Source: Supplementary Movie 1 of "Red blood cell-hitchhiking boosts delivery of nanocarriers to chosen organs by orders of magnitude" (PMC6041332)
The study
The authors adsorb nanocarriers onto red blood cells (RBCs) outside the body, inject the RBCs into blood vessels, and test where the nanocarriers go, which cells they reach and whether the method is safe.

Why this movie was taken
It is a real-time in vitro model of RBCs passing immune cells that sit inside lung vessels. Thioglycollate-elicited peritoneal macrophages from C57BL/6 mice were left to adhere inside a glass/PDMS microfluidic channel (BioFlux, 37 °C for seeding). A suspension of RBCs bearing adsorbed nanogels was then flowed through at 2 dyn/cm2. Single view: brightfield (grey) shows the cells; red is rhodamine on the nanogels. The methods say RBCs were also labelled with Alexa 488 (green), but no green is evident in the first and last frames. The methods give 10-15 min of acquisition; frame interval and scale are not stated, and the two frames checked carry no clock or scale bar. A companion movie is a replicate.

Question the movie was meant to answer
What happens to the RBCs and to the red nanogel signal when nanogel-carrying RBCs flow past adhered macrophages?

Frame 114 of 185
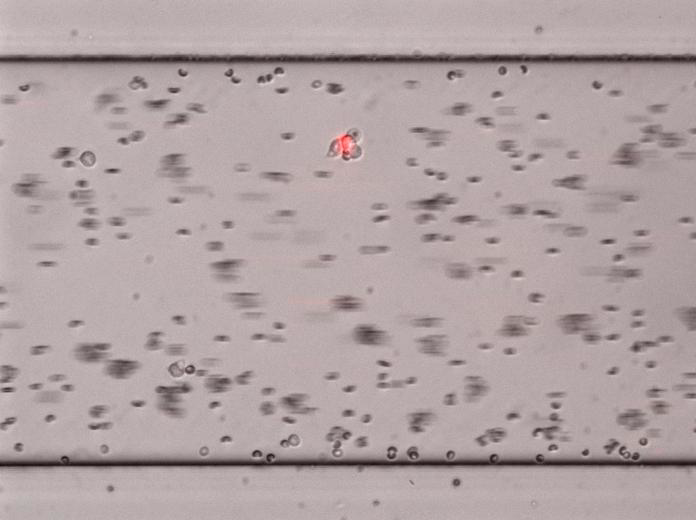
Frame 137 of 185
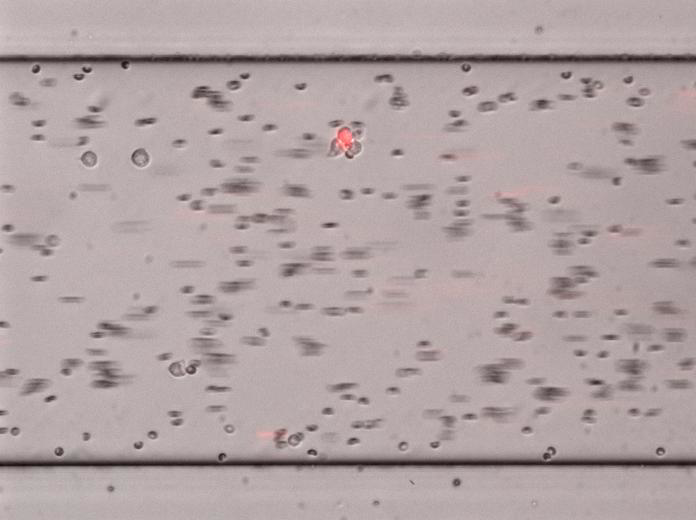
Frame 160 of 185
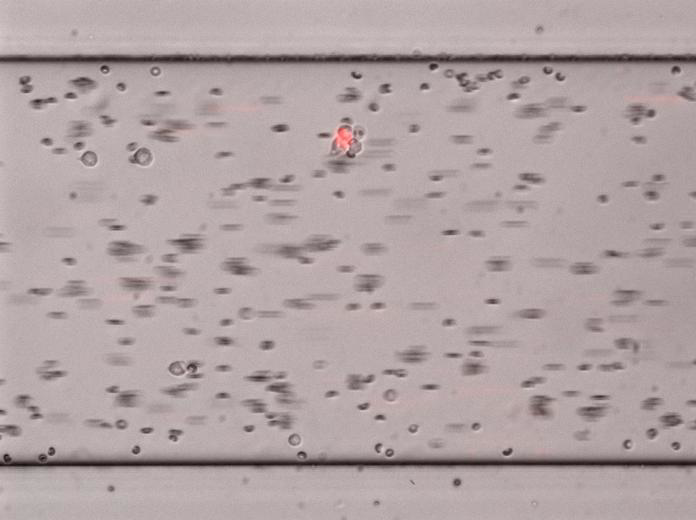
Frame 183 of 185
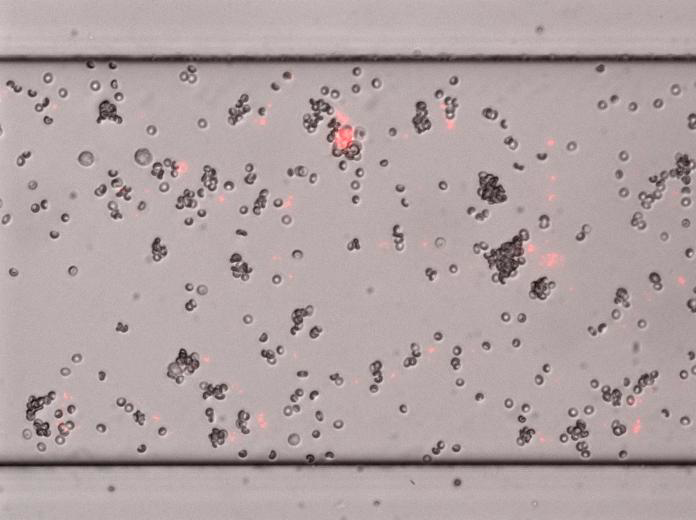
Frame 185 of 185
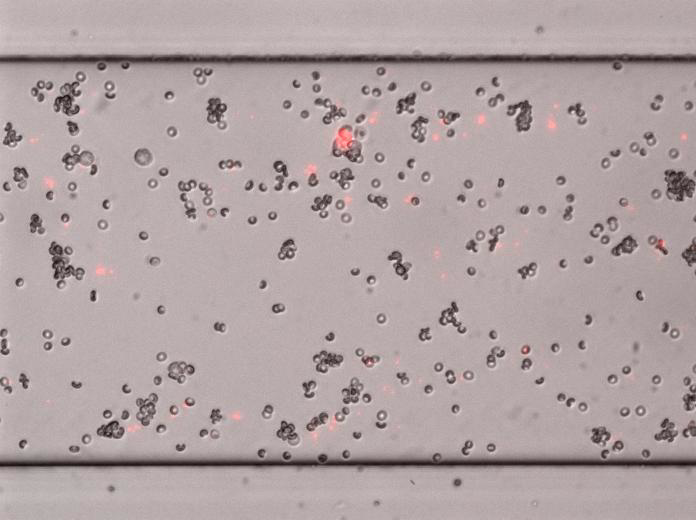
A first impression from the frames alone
Many loaded red cells travel as tight multicell clumps. Seen: when flow slows, the suspension resolves into single biconcave cells and compact clumps, some of many cells, with some rhodamine travelling with clumps. Broad dense smears from 11 onward suggest clumps were already present, but the largest could have formed or grown as shear fell. Inference: nanogels may bridge membranes, or handling or reversible low-shear aggregation may be responsible. The notes cite work in which lysozyme-dextran nanogels did not agglutinate red cells (PMC5785499), so clumping here would be unexpected if these are the same carriers. Clumps could lodge in capillaries and mimic targeted delivery.

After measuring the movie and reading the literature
Nanogel-loaded red cells clump, and clumps look redder
In a movie of red blood cells carrying drug nanogels, a third to a half of the red-cell area is in tight clumps, and 19 of 31 tracked groups of three or more cells were clearly red with nanogel against 8 of 79 single cells, although the paper reports no significant clumping; no bare-cell control was filmed, so the cause is unknown.

The test that would settle the cause, bare against nanogel-loaded red cells from the same preparation, was not filmed. What follows separates what is seen from what is inferred.

The movie was made to show nanogel-carrying red cells passing macrophages. While flow is fast the red cells are smears. At frame 177 the blur disappears and the suspension proves to be single cells mixed with compact, irregular clumps. In frames 177-185 objects of five or more cells hold 30-48% of red-cell area; the same cells scattered at random give 0.4-1.9%. The observation is confirmed.

Some clumps predate the slowing. They are complete at 177, and wide smears are among the first arrivals. The weighted share of tall smears exceeds a random null, but their number under flow is little above it, and blurring the slow frames gives more. One clump also grew by merging. So clumping may have increased as shear fell. The replicate shows partly resolved clumps by eye soon after cells arrive; it cannot be measured.

The first reader suspected that nanogel bridges the cells. Red and brightfield were recorded half a frame interval apart, so red sits downstream of its owner. Following each object at its own speed, 19 of 31 groups of three or more cells are clearly red, against 8 of 79 singles and none at the reversed delay; mean red differs about tenfold and survives speed matching. Doublets are inconclusive: 3 of 14, and pooled one-to-two-cell objects show no red peak. Twelve of 31 groups are not clearly red. Visible nanogel is thus enriched in groups of three or more. That fits bridging, but nanogel trapped in clumps made by handling would look similar, and an apparent display floor may hide dim cargo on singles. I put nanogel as main cause at 0.45.

One event bears on the movie's own message. The main macrophage group goes from no red to its plateau between frames 17 and 18, as a large clump lies over it, and gains nothing lasting through 176. This is one event in one movie; later clumps pass without adding red, and the replicate is more gradual.

The paper states that nanogels cause no significant agglutination, with smears, wells, and unchanged lung retention and pressure (Fig. 4). Those in vivo data argue against embolism, which the movie cannot test. The nearest study, PMC5785499, also found none with this carrier class, while other particles agglutinate mouse red cells at high dose. So this is a new case of a known kind: clumps in a preparation reported free of them, with visible cargo enriched in them.

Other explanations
1. Handling clumps (repeated spins, some mouse blood taken without anticoagulant, NHS-dye labelling) that trap nanogel. For: Methods list these steps; 12/31 groups lack clear red. Against: does not by itself predict the red enrichment. Untested. 0.35.
2. Reversible low-shear aggregation. For: one clump grew by merging; fewer tall smears under flow than in blurred slow frames. Against: clumps complete at 177 and many-cell smears at 6-11 and 176; irregular clusters, not stacks; washed cells in dilute medium. 0.1 as main cause.
3. Medium causing agglutination: Methods name plain DMEM/F12 for the red-cell step, serum not stated. 0.05.
4. Chance overlap in a deep channel: 0.4-1.9% expected, 30-48% seen. Below 0.02.
5. Red enrichment from optical stacking plus a display floor. For: single-cell median 0.00; piled cells add signal; stacking depth was not measured. Against: about 10-fold at 3-4 cells. 0.15 for the enrichment.

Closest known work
Nearest: PMC5785499 (passages opened): polystyrene beads agglutinate mouse and human RBCs at 50:1, lysozyme-dextran nanogels do not even at 4-fold higher ratio. Same carrier class, opposite result; the source allows 200-3000:1, the dose here is not stated.
PMC6041332 (source, passages opened): reports no significant nanogel agglutination; its own movie shows clumps.
PMC9287723 (passages opened): PLGA50:50 agglutinates mouse RBCs at 500-1000:1, and rabbit RBCs agglutinate at the lowest ratios; same kind of effect, different particle; no cargo per clump in the passages read.
PMC12047439 (passages opened): PACE at 100:1 does not substantially affect aggregation; names aggregation as a dose limit.
PMC9670059 (not opened; abstract): free dextran aggregates RBCs at 2-5 g/dL.
Left as new: clumps in a nanogel preparation reported free of them, and cargo compared between single and grouped carrier cells. Neither was found in the searches made.

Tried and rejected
First clump count included the channel wall (11,500 px2 object); redone. Zero-lag red/cell overlap finds nothing because channels are sequential; replaced by the velocity-scaled delay. Untracked class profiles: red peak for 3-4, 5-9 and >=10 cells but none for 1-2 cells; a lenient any-red test gave downstream 59/647, 52/130, 53/88, 20/22 against upstream 89/647, 30/130, 24/88, 10/22, so small objects show no excess. Tracked doublets looked red on average, but 3/14 by count, so the doublet claim is dropped. Tracking keeps only steady, isolated objects; chance tracks 13 reversed against 181 forward. Smear height is weak at high density (null 0.36-0.56 at N=600), so late Movie 2 is not used. Total red divided between singles and clumps was not measured, so 'most cargo is on clumps' is not claimed.

